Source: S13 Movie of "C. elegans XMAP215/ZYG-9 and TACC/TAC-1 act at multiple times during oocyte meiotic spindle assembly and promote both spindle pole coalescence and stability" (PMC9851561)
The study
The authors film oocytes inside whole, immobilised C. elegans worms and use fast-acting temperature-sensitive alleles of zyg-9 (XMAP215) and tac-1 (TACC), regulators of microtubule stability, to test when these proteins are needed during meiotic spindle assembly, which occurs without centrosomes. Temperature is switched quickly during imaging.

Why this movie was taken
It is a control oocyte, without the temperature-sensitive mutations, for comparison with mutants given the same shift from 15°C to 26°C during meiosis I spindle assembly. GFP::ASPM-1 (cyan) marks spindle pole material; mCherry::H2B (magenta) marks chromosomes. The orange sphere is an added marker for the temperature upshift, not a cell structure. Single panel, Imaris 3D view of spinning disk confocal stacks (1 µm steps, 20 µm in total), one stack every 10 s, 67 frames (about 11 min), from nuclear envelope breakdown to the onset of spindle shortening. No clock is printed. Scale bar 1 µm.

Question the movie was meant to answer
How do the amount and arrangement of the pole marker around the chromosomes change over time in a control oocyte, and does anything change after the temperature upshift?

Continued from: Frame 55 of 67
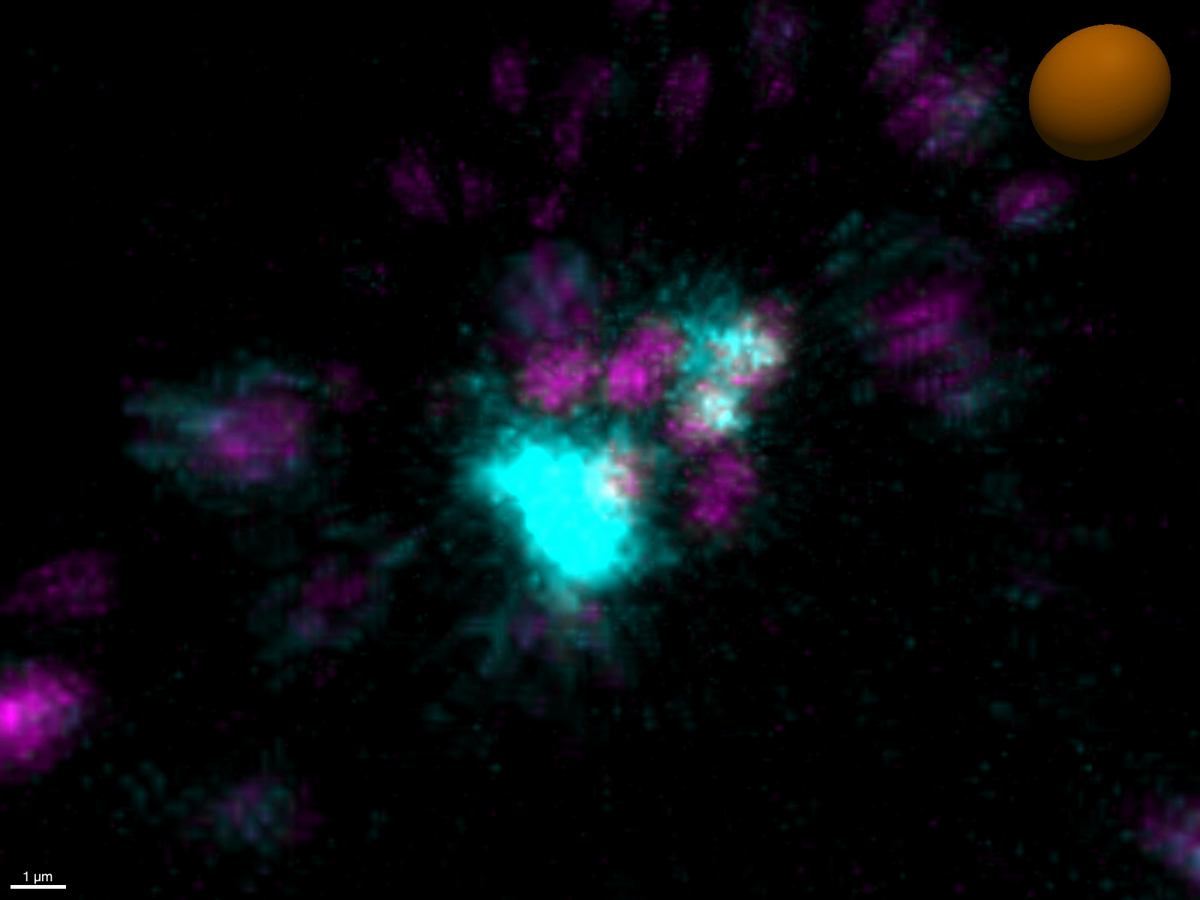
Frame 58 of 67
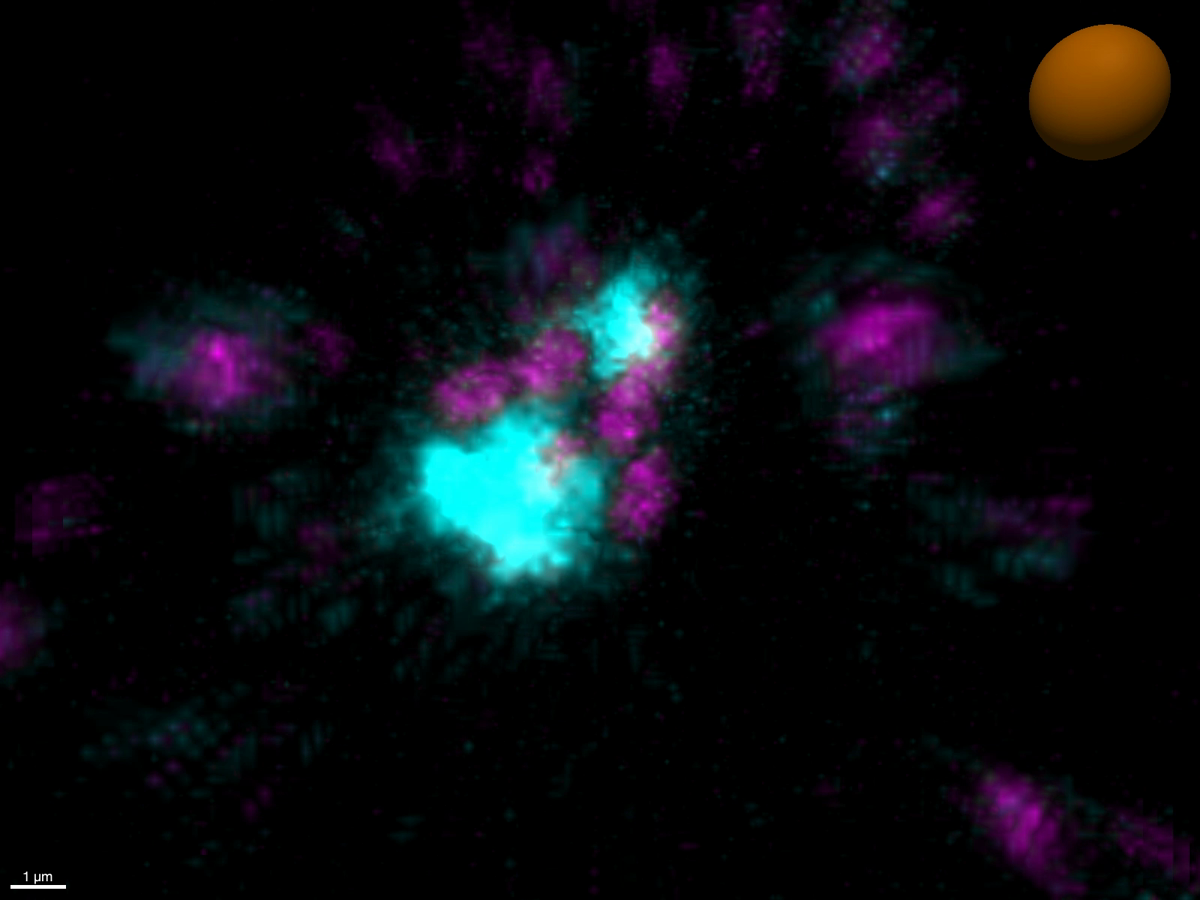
The oocyte consolidates its weaker pole. Within 10 s the two ASPM-1 foci there become one compact, brighter mass between the upper bivalents, and it stays single for the next 20 s, unlike the brief joining seen before. Their minus ends have probably coalesced through crosslinking and dynein-type clustering. Movement is gentler now, steps of about 1 µm, so this is less likely to be a viewing effect, although a small turn could still overlap the foci. By the end the focus is elongated, with a hazy tip pointing away from the dominant pole.

The dominant pole briefly becomes ragged, with a second lobe over the bivalent it overlaps, then fills out again, broad and about four times its partner's area. The two poles are thus each nearly single but still unequal.

Pole separation stays near 4 µm, so sustained shortening is not evident. In the H2B signal alone the six bivalents still form two loose rows of three, one partly under the dominant pole, and spread over about 3.5 to 4 µm of the axis. This is not a plate. Just over 6 min after the upshift, pole coalescence continues at 26°C.

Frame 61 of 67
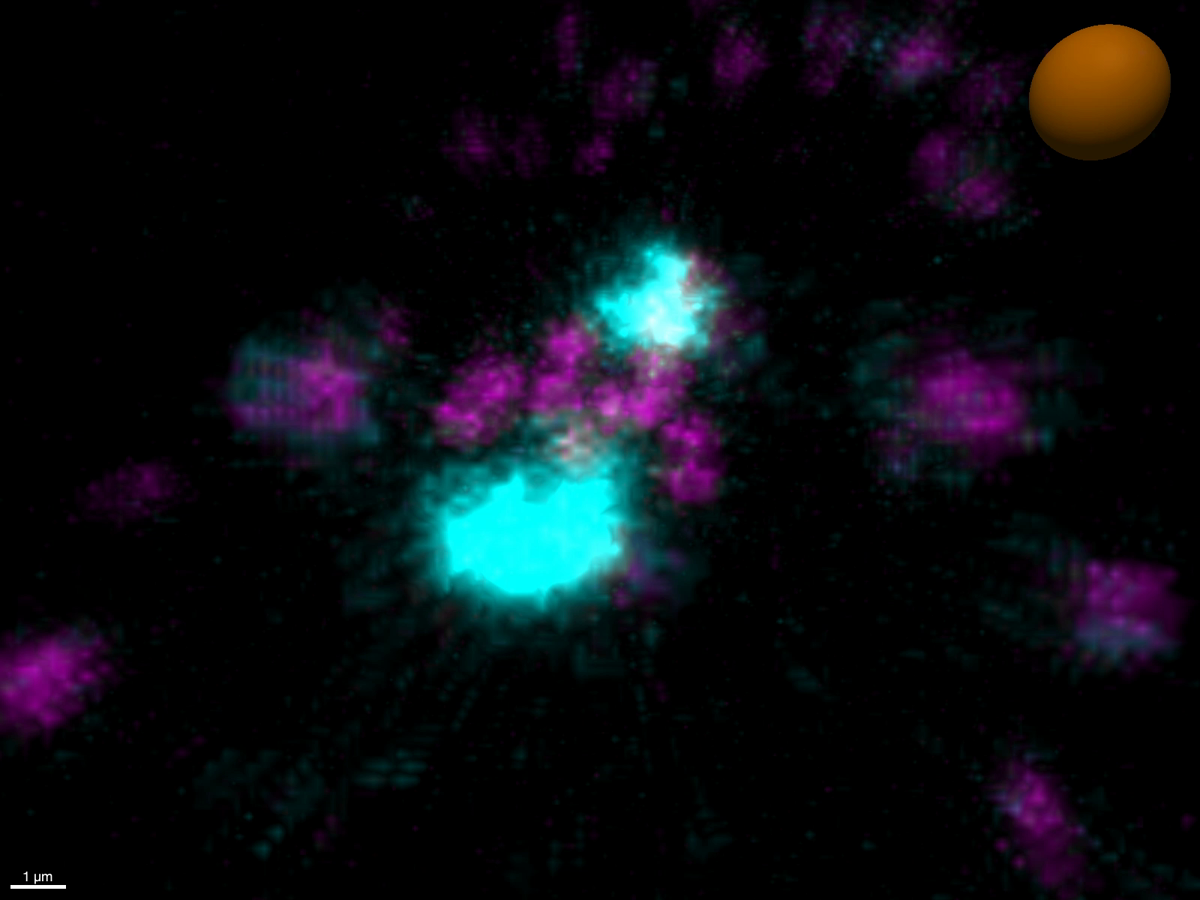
The oocyte enlarges its weaker pole while its dominant pole opens and closes again. In the first 20 s the dominant pole stretches sideways and sends a broad ASPM-1 arm along its inner bivalent toward the other pole. Within the next 10 s that arm disappears as a separate bundle, and the pole becomes a dense oval set off from the chromosomes. Minus ends were probably drawn back into the core by dynein-type clustering, although such a quick change could include turning.

The weaker pole stays single and its bright area grows by about 60%, so its consolidation has lasted and it is now gaining pole material, or gathering more of it. Pole separation dips to about 3 µm in the first 10 s and then rises to about 4.5 µm. The dip and recovery fit tilt and the changing shape of the dominant pole, so neither shortening nor elongation is shown.

The H2B signal alone shows all six bivalents. Several lie across the space between the poles, but one overlaps the weaker pole, and together they still spread over about 4 µm of the axis, no narrower than before. Congression has therefore not visibly advanced. Over 6.5 min after the upshift, heat has not undone bipolarity.

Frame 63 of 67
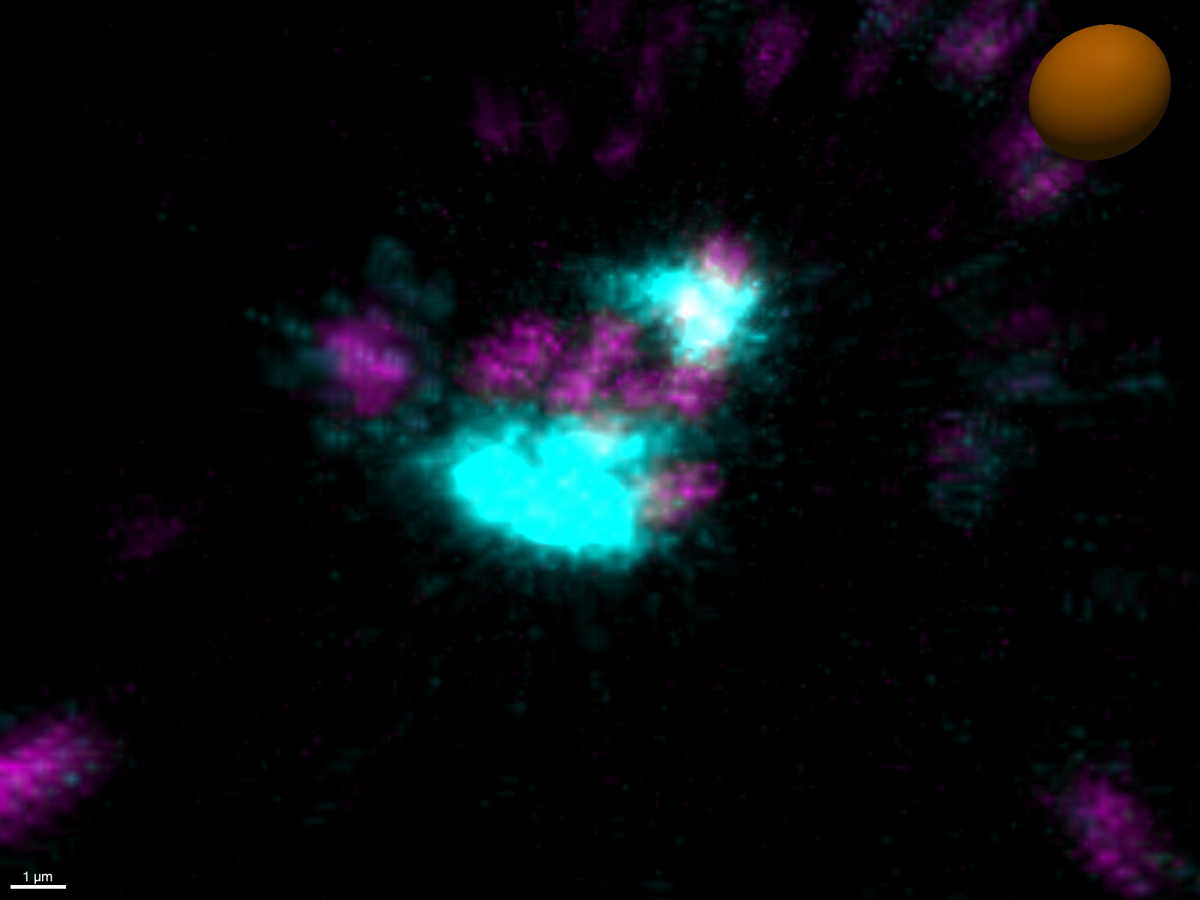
The oocyte keeps a two-pole spindle, but its dominant pole opens again and the bivalents spread slightly further along the axis. Over 20 s, the ASPM-1 oval broadens and develops an inner lobe that reaches a faint, partly overlapped bivalent. Minus-end bundles beside that chromosome may have loosened from the core, or a small turn may have exposed them.

Three bivalents still form a row across the axis. Another, two-lobed and set slightly apart, becomes shorter and rounder and ends against the side of the dominant pole, which suggests turning. The sixth becomes clear partly on the outer side of the weaker pole, having stayed beside it throughout. Congression is therefore incomplete.

The weaker pole stays single, with a hazy side arm, and is again slightly larger. Pole separation falls from about 4.5 to 4 µm, mostly in the first 10 s, within the range already produced by tilt, so shortening is not established. About 7 min after the upshift, bipolarity holds, still unequal.

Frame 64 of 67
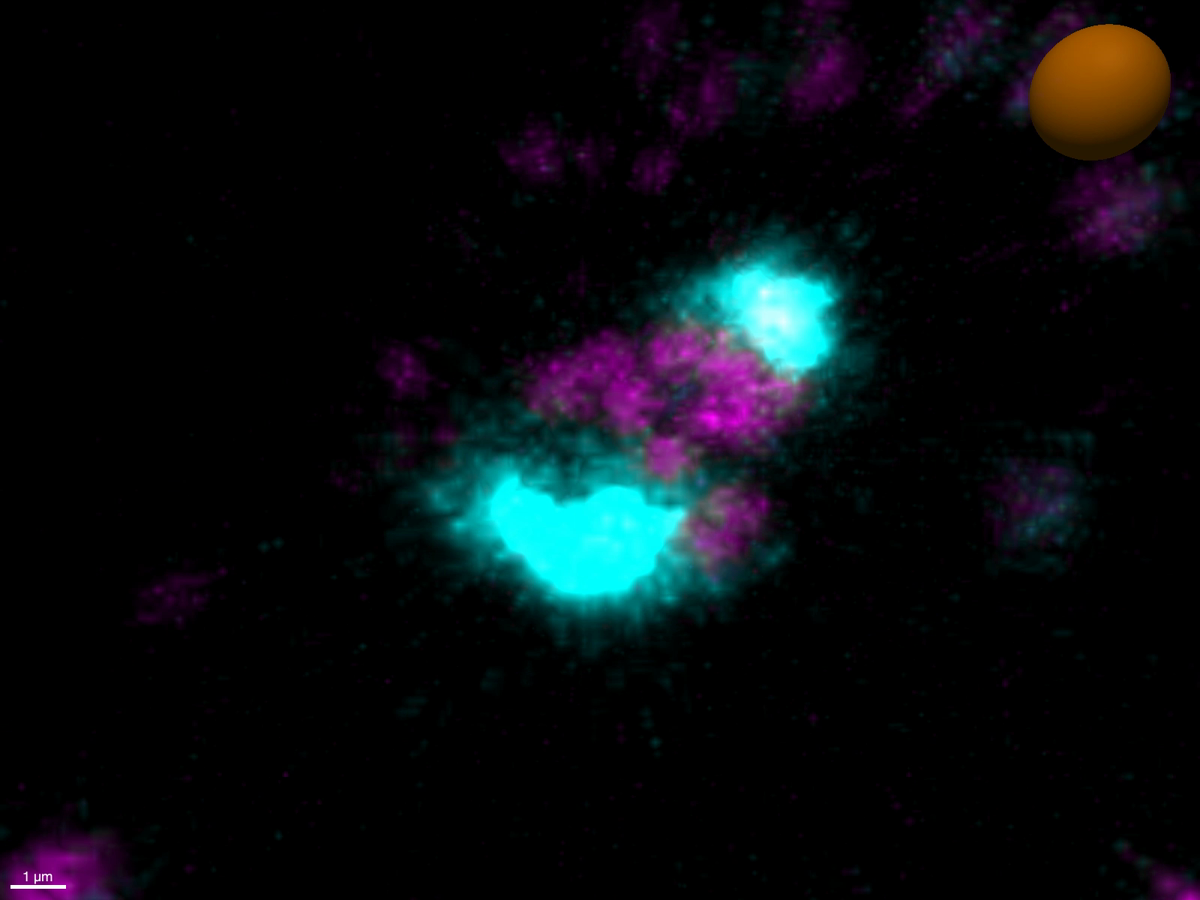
The oocyte's weaker pole becomes a substantial, compact one, so the spindle is less lopsided than at any recent point. Within 10 s its ASPM-1 changes from an uneven patch with a side arm into a dense, brighter mass. Pole separation returns from about 4 to 5 µm as the spindle moves about 1 µm, so a flatter view probably helps and argues against shortening having begun. View alone is a poor explanation for the pole's size, however: its bright signal has risen fairly steadily, about twofold over the last 50 s. The pole is probably accumulating or gathering more minus-end material.

The dominant pole draws back its inner lobe and becomes a shallow crescent facing the chromosomes, with only faint ASPM-1 left in between. The partly hidden bivalent there now shows as a small separate body.

The sixth bivalent has not joined the others: in the H2B signal alone, a lobe still lies over the weaker pole. Another bivalent sits beside the dominant pole, off the main group, so the chromosomes still span about 4 µm of the axis and congression is incomplete. Over 7 min after the upshift, bipolarity persists.

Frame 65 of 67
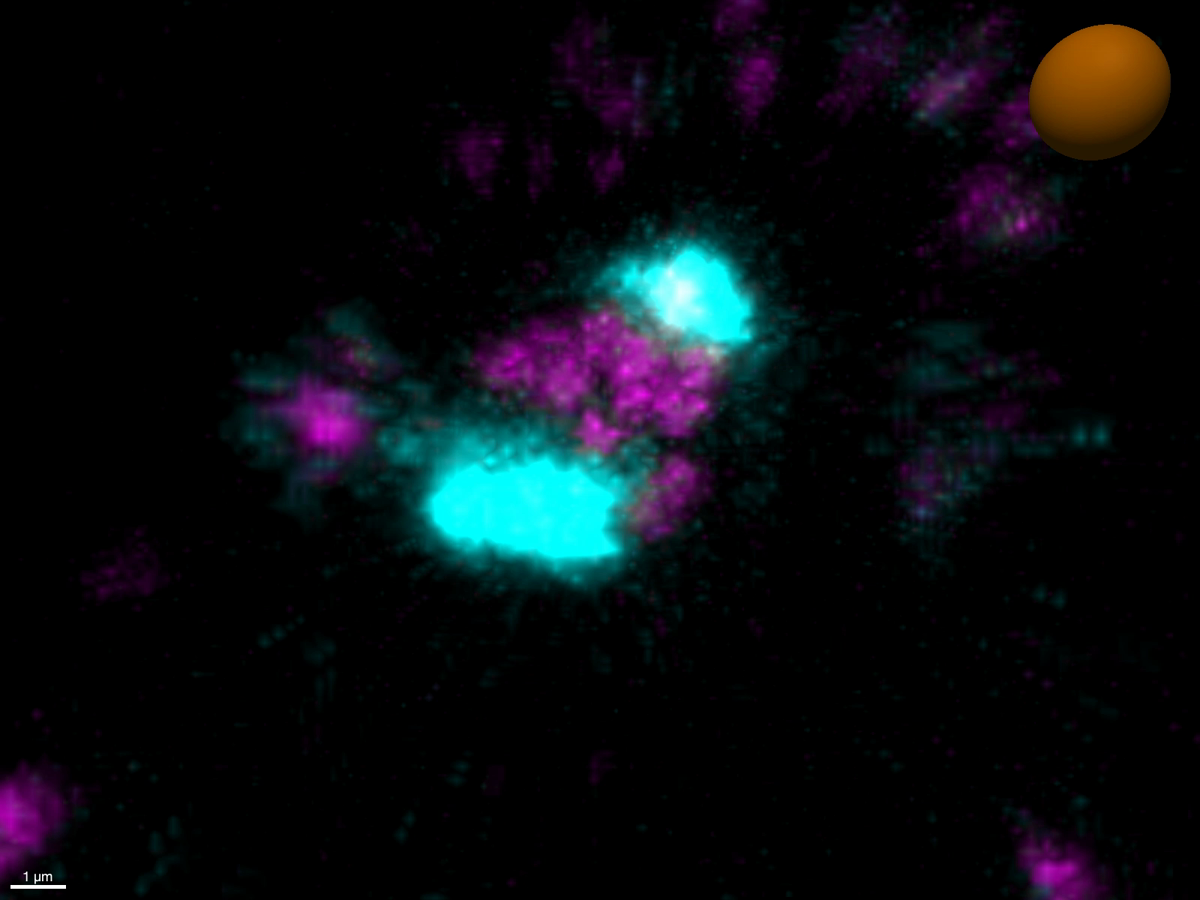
The oocyte begins to bring its bivalents closer together along the spindle axis, while its dominant pole closes up. Over 10 s the chromosomes' spread along the axis falls from about 4 to 3.3 µm, with only a small drop in pole separation, which would fit congression; one step could still include a turn. The group remains nearer the weaker pole. In the H2B signal alone a lobe of one bivalent still overlaps that pole, and the two-lobed bivalent still lies beside the dominant pole, so alignment is incomplete.

The dominant pole's shallow ASPM-1 crescent becomes a dense, blunt block with no inner hollow, leaving only faint haze toward the chromosomes. Loosely gathered minus ends may have been drawn together, but the spindle moves about 1 µm along with the possible sperm nuclei, so a small turn could also hide the notch.

The weaker pole stays single, compact and bright through this movement, which makes its recent strengthening less likely to be one favourable view. The poles lie just under 5 µm apart, within earlier tilt-related variation, so shortening is not established. The body brightening outside the spindle carries both signals and is probably a sperm nucleus, not a third pole. Almost 7.5 min after the upshift, heat has not undone bipolarity.

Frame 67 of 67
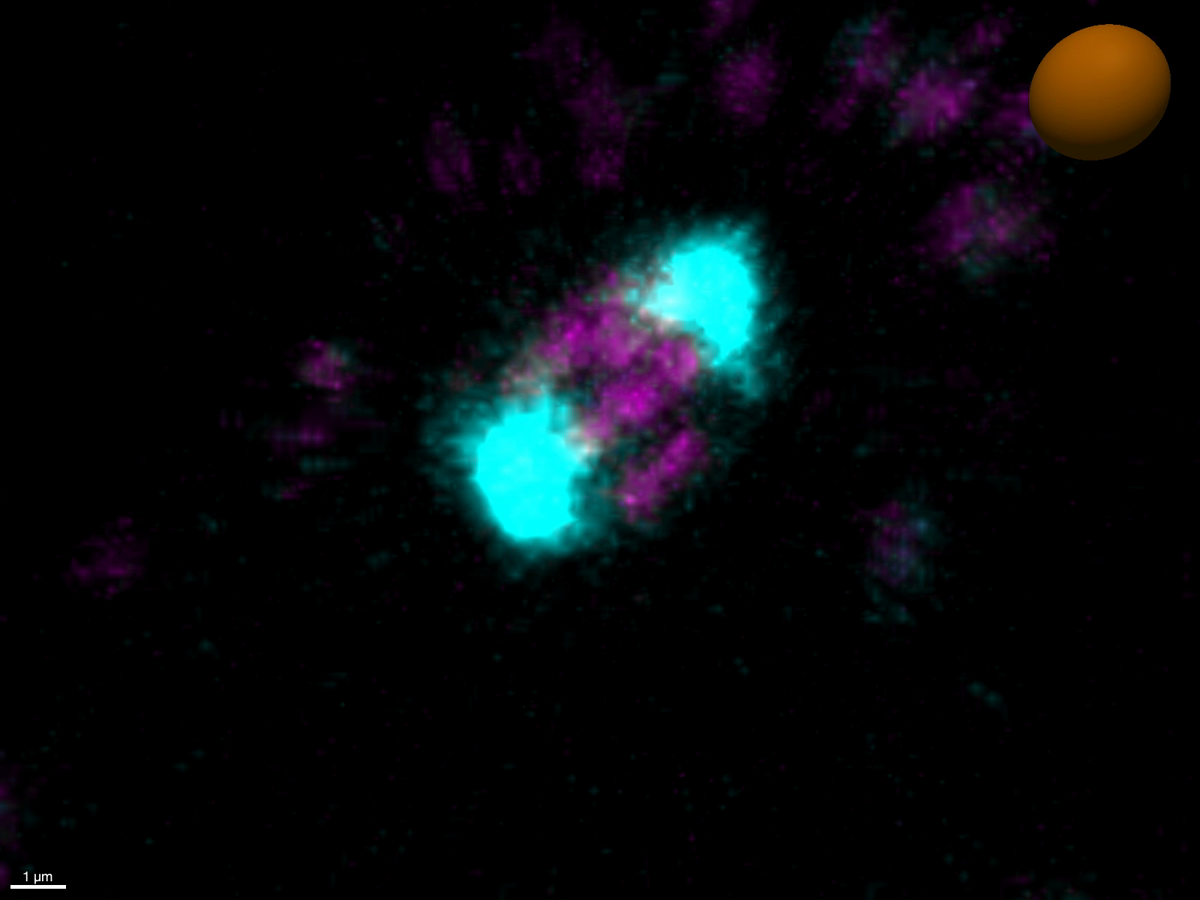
The oocyte finishes the movie with two compact poles of similar size and its bivalents drawn into the space between them. Over 20 s the dominant pole's ASPM-1 block narrows across the axis from just over 3 to about 2.2 µm and its bright area shrinks, while the weaker pole stays single and bright. Tighter gathering of minus ends could produce this, and loss of material is possible too; saturation prevents a choice. The axis also swings in the last 10 s, so part of the narrowing may be turning.

The bivalents now clear both poles except for slight overlaps. The earlier narrowing of their spread along the axis persists, ending near 3 µm, and the group moves closer to the middle. This spread stays small when the poles appear furthest apart, so tilt alone does not explain it: congression has advanced. Several bivalents lie side by side and stretch parallel to the axis, including the two-lobed one that has come free of the dominant pole's side, as expected if homologs face opposite poles. The array is close to a plate, though not a perfectly tight one.

Pole separation rises to about 5.3 µm, then falls to 4.4. This may be the onset of shortening, but one step within the tilt range cannot show it.

Nearly 8 min after the upshift, this control has gone from a diffuse shell through several foci to two poles, with no lasting disruption by heat.

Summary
A C. elegans oocyte builds its meiotic spindle without centrosomes. From other work, a microtubule cage forms around the chromosomes with ASPM-1 along its bundles, and ASPM-1 then becomes restricted to foci that merge into two poles (PMC7328010). At 0 s, H2B shows scattered bivalents inside an ASPM-1-poor, probably nuclear, space. The bivalents draw together by about 50 s, and only then, from about 60 s, does ASPM-1 build a patchy shell around them. By about 140 s at least three patches stand out. The upshift comes at about 190–200 s. Four foci are seen at 220–250 s; the central one merges toward a dominant pole and another arm is lost by 270 s. A further focus merges near 400 s, and the weaker pole's two foci become one by 550–570 s. That pole then grows steadily. At 660 s two compact poles of similar size flank bivalents that have drawn into a nearly plate-like group. Clustering of minus ends, probably by dynein, which focuses these poles in other work (PMC8963883), would explain this, but microtubules are unlabelled. Probable ovulation movements repeatedly tilted the spindle.

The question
The movie answers the question partly. ASPM-1 around the chromosomes goes from almost absent (frame 1), through a diffuse shell (frame 10) and several foci (frames 19–27), to two unequal poles (frames 39–58) and finally two similar compact ones (frame 67). Its signal near the chromosomes roughly doubles between frames 10 and 20 before the poles saturate, which favours recruitment as well as concentration; later, saturation prevents separating them. Late in the movie little ASPM-1 remains between the poles. After the upshift, I see no lasting dispersal, pole loss or new block. Loosening at frames 39, 50 and 63 reversed. A subtle change in speed cannot be judged without an unshifted control. The small late drop in pole separation does not establish shortening.

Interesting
1. One pole dominated from about 270 s, and equalisation was gradual: the ratio of bright areas fell from more than ten at frame 42 to about four at frame 58, two at frame 64 and 1.3 at the end. Early foci may capture minus ends competitively, with the second pole filling later. A downshifted control of the same study shows more even poles, so strong asymmetry is not a fixed feature. I am fairly sure of the asymmetry, less of its degree, because of saturation and tilt. Measuring total unsaturated ASPM-1 per pole in 3D across many oocytes would test it.

2. Bipolarity preceded chromosome alignment. At frame 48 six bodies formed two rows of three across an ASPM-1-poor gap, and the chromosomes spanned about 4 µm of the axis until frame 64. They then narrowed to about 3 µm and moved nearer the middle, as the poles became similar. Pole focusing may not require congression, while congression may need two balanced poles. I am fairly sure of the order, less of any causal link. Tracking bivalents along the 3D pole axis, and perturbing chromosomal kinesins, would test this.

3. Bodies outside the spindle carry H2B and a variable, often weak or offset ASPM-1-channel signal (frames 33 and 58); in the downshifted control similar bodies carry little of it. They are probably sperm, which might retain ASPM-1 or autofluoresce, or be displaced between exposures of the two channels. Identity is likely, the cause uncertain. Imaging unlabelled worms, and mating labelled males to unlabelled hermaphrodites, would help separate these.

